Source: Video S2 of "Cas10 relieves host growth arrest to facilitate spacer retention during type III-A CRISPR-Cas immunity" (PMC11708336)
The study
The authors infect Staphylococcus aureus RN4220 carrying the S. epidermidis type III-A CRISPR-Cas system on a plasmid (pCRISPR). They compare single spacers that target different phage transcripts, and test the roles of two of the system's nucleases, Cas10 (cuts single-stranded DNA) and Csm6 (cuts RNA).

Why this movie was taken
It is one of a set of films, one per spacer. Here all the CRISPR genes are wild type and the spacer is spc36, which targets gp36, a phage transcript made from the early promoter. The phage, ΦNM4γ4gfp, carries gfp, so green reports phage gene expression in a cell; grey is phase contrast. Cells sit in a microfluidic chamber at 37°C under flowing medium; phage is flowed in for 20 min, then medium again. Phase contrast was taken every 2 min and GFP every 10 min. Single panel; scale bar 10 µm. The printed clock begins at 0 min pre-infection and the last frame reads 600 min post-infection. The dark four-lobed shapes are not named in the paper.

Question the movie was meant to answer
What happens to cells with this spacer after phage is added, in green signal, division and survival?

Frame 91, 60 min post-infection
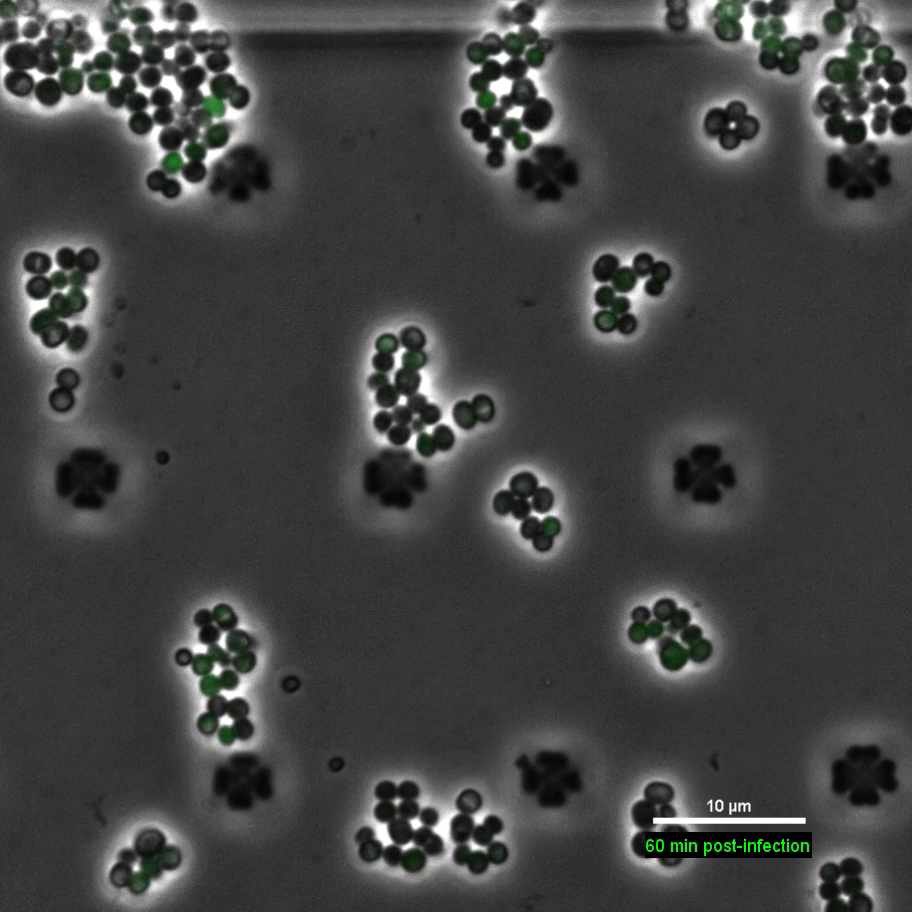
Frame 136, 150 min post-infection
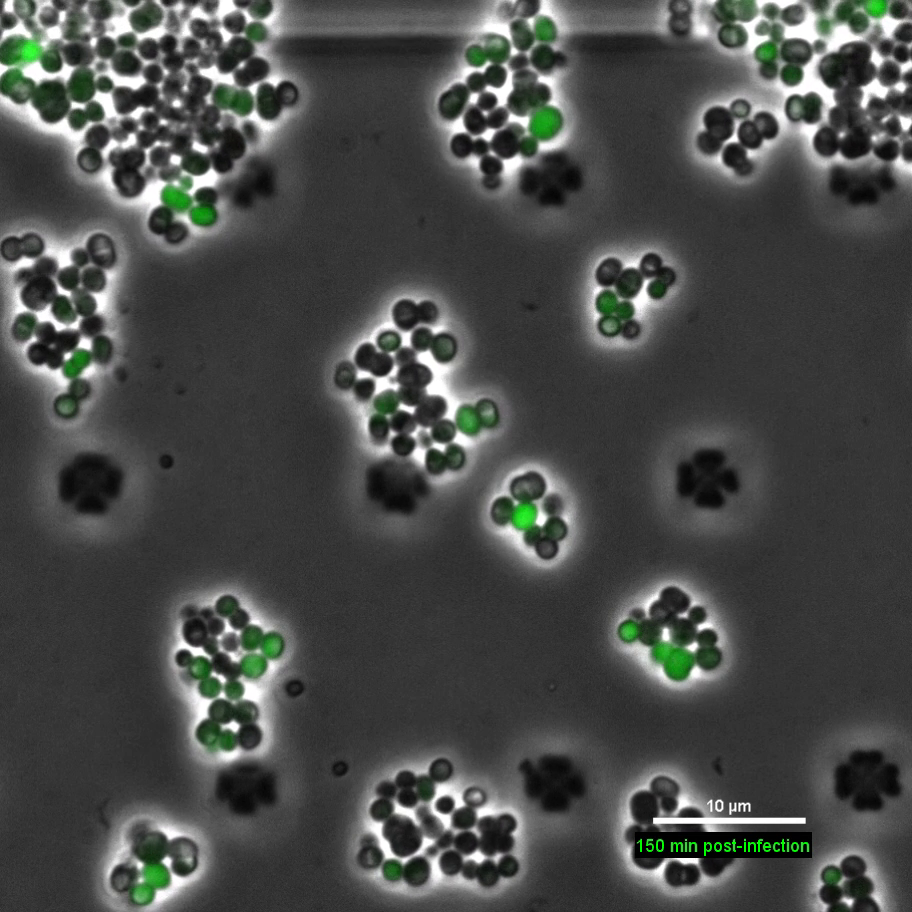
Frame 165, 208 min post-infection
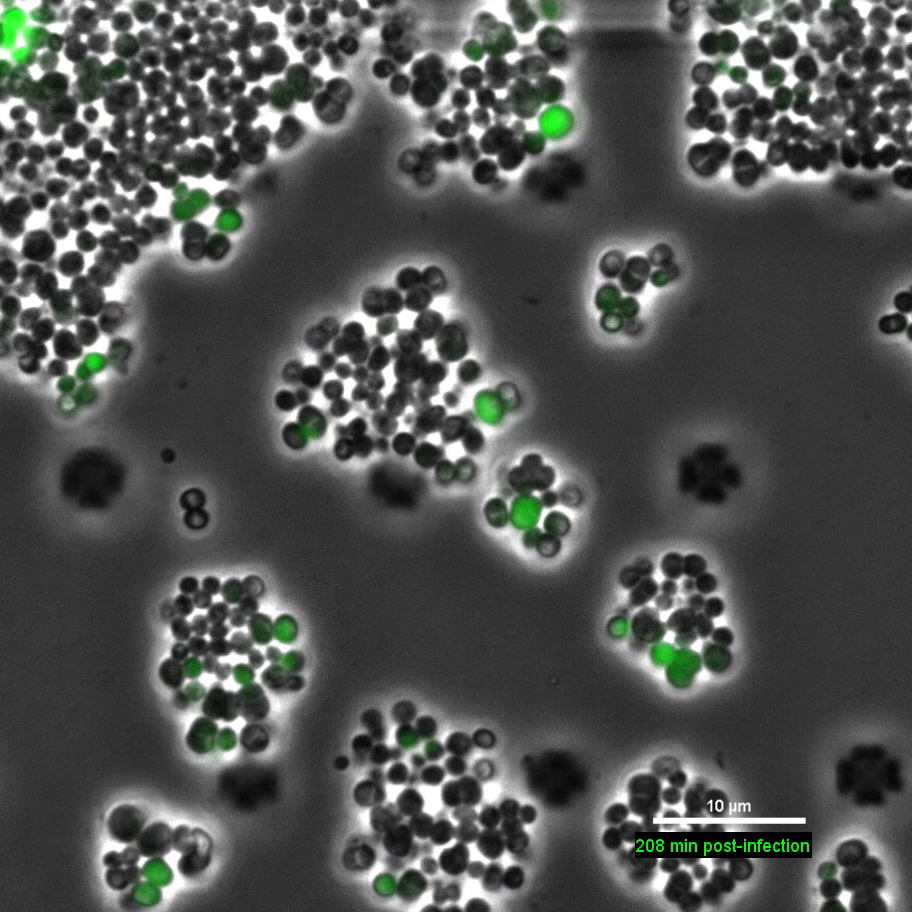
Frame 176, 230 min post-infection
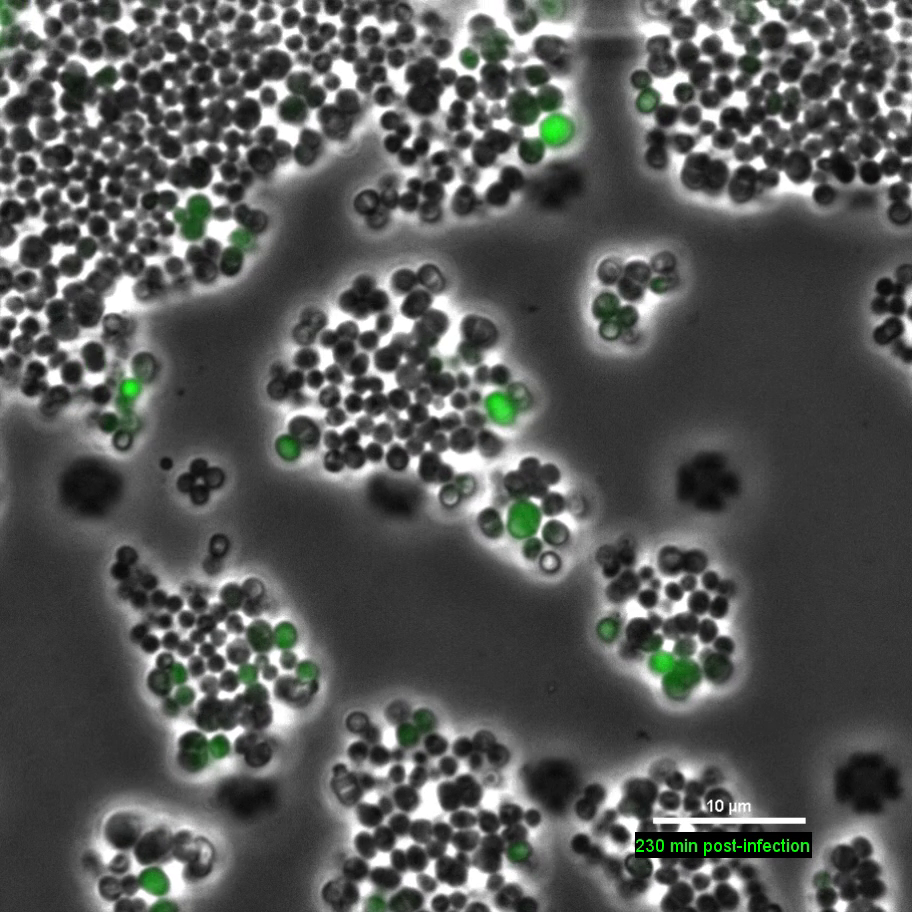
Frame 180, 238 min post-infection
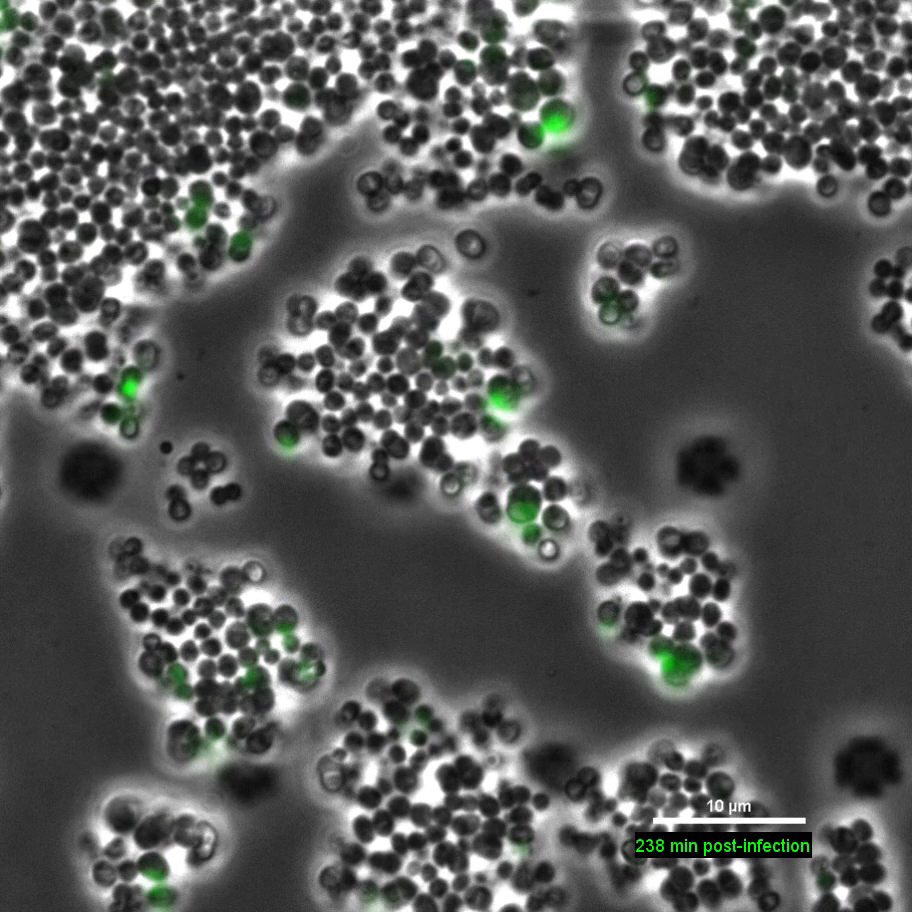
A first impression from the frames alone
Fate looks shared within a clonal microcolony, not only set cell by cell. Seen: the small right-hand cluster keeps about ten cells from 208 to 282 min, including members with little GFP, while the central cluster goes from about 25 to 60 cells in 58 min and the bottom cluster also expands strongly. The lower-left corner cluster likewise gains few cells and has many enlarged ones. Each cluster grew largely from one or a few founders. Inference: relatives may inherit a state such as plasmid copy number or Csm complex level, or share a local phage dose. The notes stress single-cell variation and do not test this.

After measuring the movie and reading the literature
One bacterial cluster stalls after phage, others regrow
After phage attack, one of eight bacterial clusters measured in this film grew least and barely multiplied for hours, but cells in most clusters had mixed fates, and the film cannot tell inherited state, phage exposure and chance apart.

The test this claim needs, blind lineage tracking with phage dose known, could not be done. An automatic tracker failed its own control, and in this chamber founder family and position are the same thing. The shared-fate idea is therefore neither shown nor excluded.

What is seen: staphylococci with a spacer against the early phage transcript gp36 mostly pause and then regrow, but one small cluster ends with the least growth of eight measured, 1.45-fold in footprint by frame 151 against 1.65 to 2.43-fold. It had grown normally before phage, from two to about eight cells. It stands out only late: at frame 131 three other clusters are almost as low. Nor is it uniform, since some cells fade or turn pale, some swell, and one doublet divides late. The first reader's second example does not hold: the lower-left cluster goes from 5 to 19 detected cells by frame 185. Most clusters mix dividing and undivided cells.

Green signal shows no detectable family component (84-96 cells, 11 families; variance share 0.00, -0.01, 0.07), with good power for 0.3 but not for 0.1. By-eye division scores, 35 of 91 cells in ten families, are more uneven than chance (p 0.006), but they were unblinded and approximate, and outside the two larger clusters p is 0.052.

Unequal phage exposure plus chance is my leading reading, at only about 45%. In the spc47 film dark cells are 3-5% near colony rims and 14-21% deeper inside at 40 min. Yet that contrast is not significant at the three later frames, begins at depths that few spc36 cells reach, and in the spc36 film green is higher away from the rim. The stalled cluster is not greener than others, the smallest cluster regrows, and cluster size does not predict growth in the spc15 or cas10HD films. Chance alone is about 30%, an inherited state about 12%.

Uneven cluster growth appears in two of four other films, with four and six clusters measured. The paper prints this same cluster in Figure 1F without comment, and I found no family analysis in the passages read. Correlated sisters in CRISPR clearance are already measured in E. coli against plasmids (PMC10561596). What would be new, a type III-A phage case, remains untested.

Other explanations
1. Independent chance (and cell loss) alone, about 30%. For: P(0 of 9) is 0.007-0.013 for one preset cluster, about 0.07-0.12 after picking the extreme of ten (my estimate); green shows no detected family component. Against: over-dispersion p 0.006, but on unblinded scores.
2. Inherited clonal state (pCRISPR copy number, Csm complex level), about 12%. For: over-dispersed scores; the left-bottom family, from its own founder, scored 0/5 beside 4/10 for left-top; touching relatives slightly more alike in green. Against: green ICC near zero, mixed fates inside most clusters; family and place coincide fully, so no measurement here separates this from dose.
3. Other or a mixture (surface attachment, nutrient or flow differences, physiology), about 10%. Untested.
4. Imaging artefact, about 3%: the stall is seen in phase contrast, the clone was not slow before phage, and frame-to-frame shifts stayed under 7 px in frames 91-165. Footprint includes halo, gaps and swelling, so it is not a cell count.

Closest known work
Nearest: PMC10561596 (opened, passages): E. coli CRISPR plasmid clearance; sisters cleared in the same cell cycle more often than random, more strongly in priming. Same idea, relatives respond alike; differs in organism, CRISPR type, plasmid rather than phage, and it has true lineages. What would be new here is only a type III-A phage case, and that is not shown.
PMC3386622 (opened, passages): theory that clonal groups are larger targets and share vulnerability by proximity; no CRISPR; predicts grouping can raise risk.
PMC11708336 (opened): source; describes cells and cultures, not families.
PMC10888962 and PMC12409350 (not opened, abstract openings only): preprint of the source; growth delay despite CRISPR protection in Pseudomonas.

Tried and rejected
Automatic lineage tracker, frames 91-165: descendants p 0.53, division p 0.10, but it gave cluster D a mean of 0.86 descendants while D visibly expands, so it fails its positive control and is not used either way. First spc47 depth test (p 0.16, rho 0.00) counted pillars and debris as dark cells; redone with pillars excluded at four frames, significant at only one. Size against growth included pillars in spc36. First zoom of A was miscropped, redone.

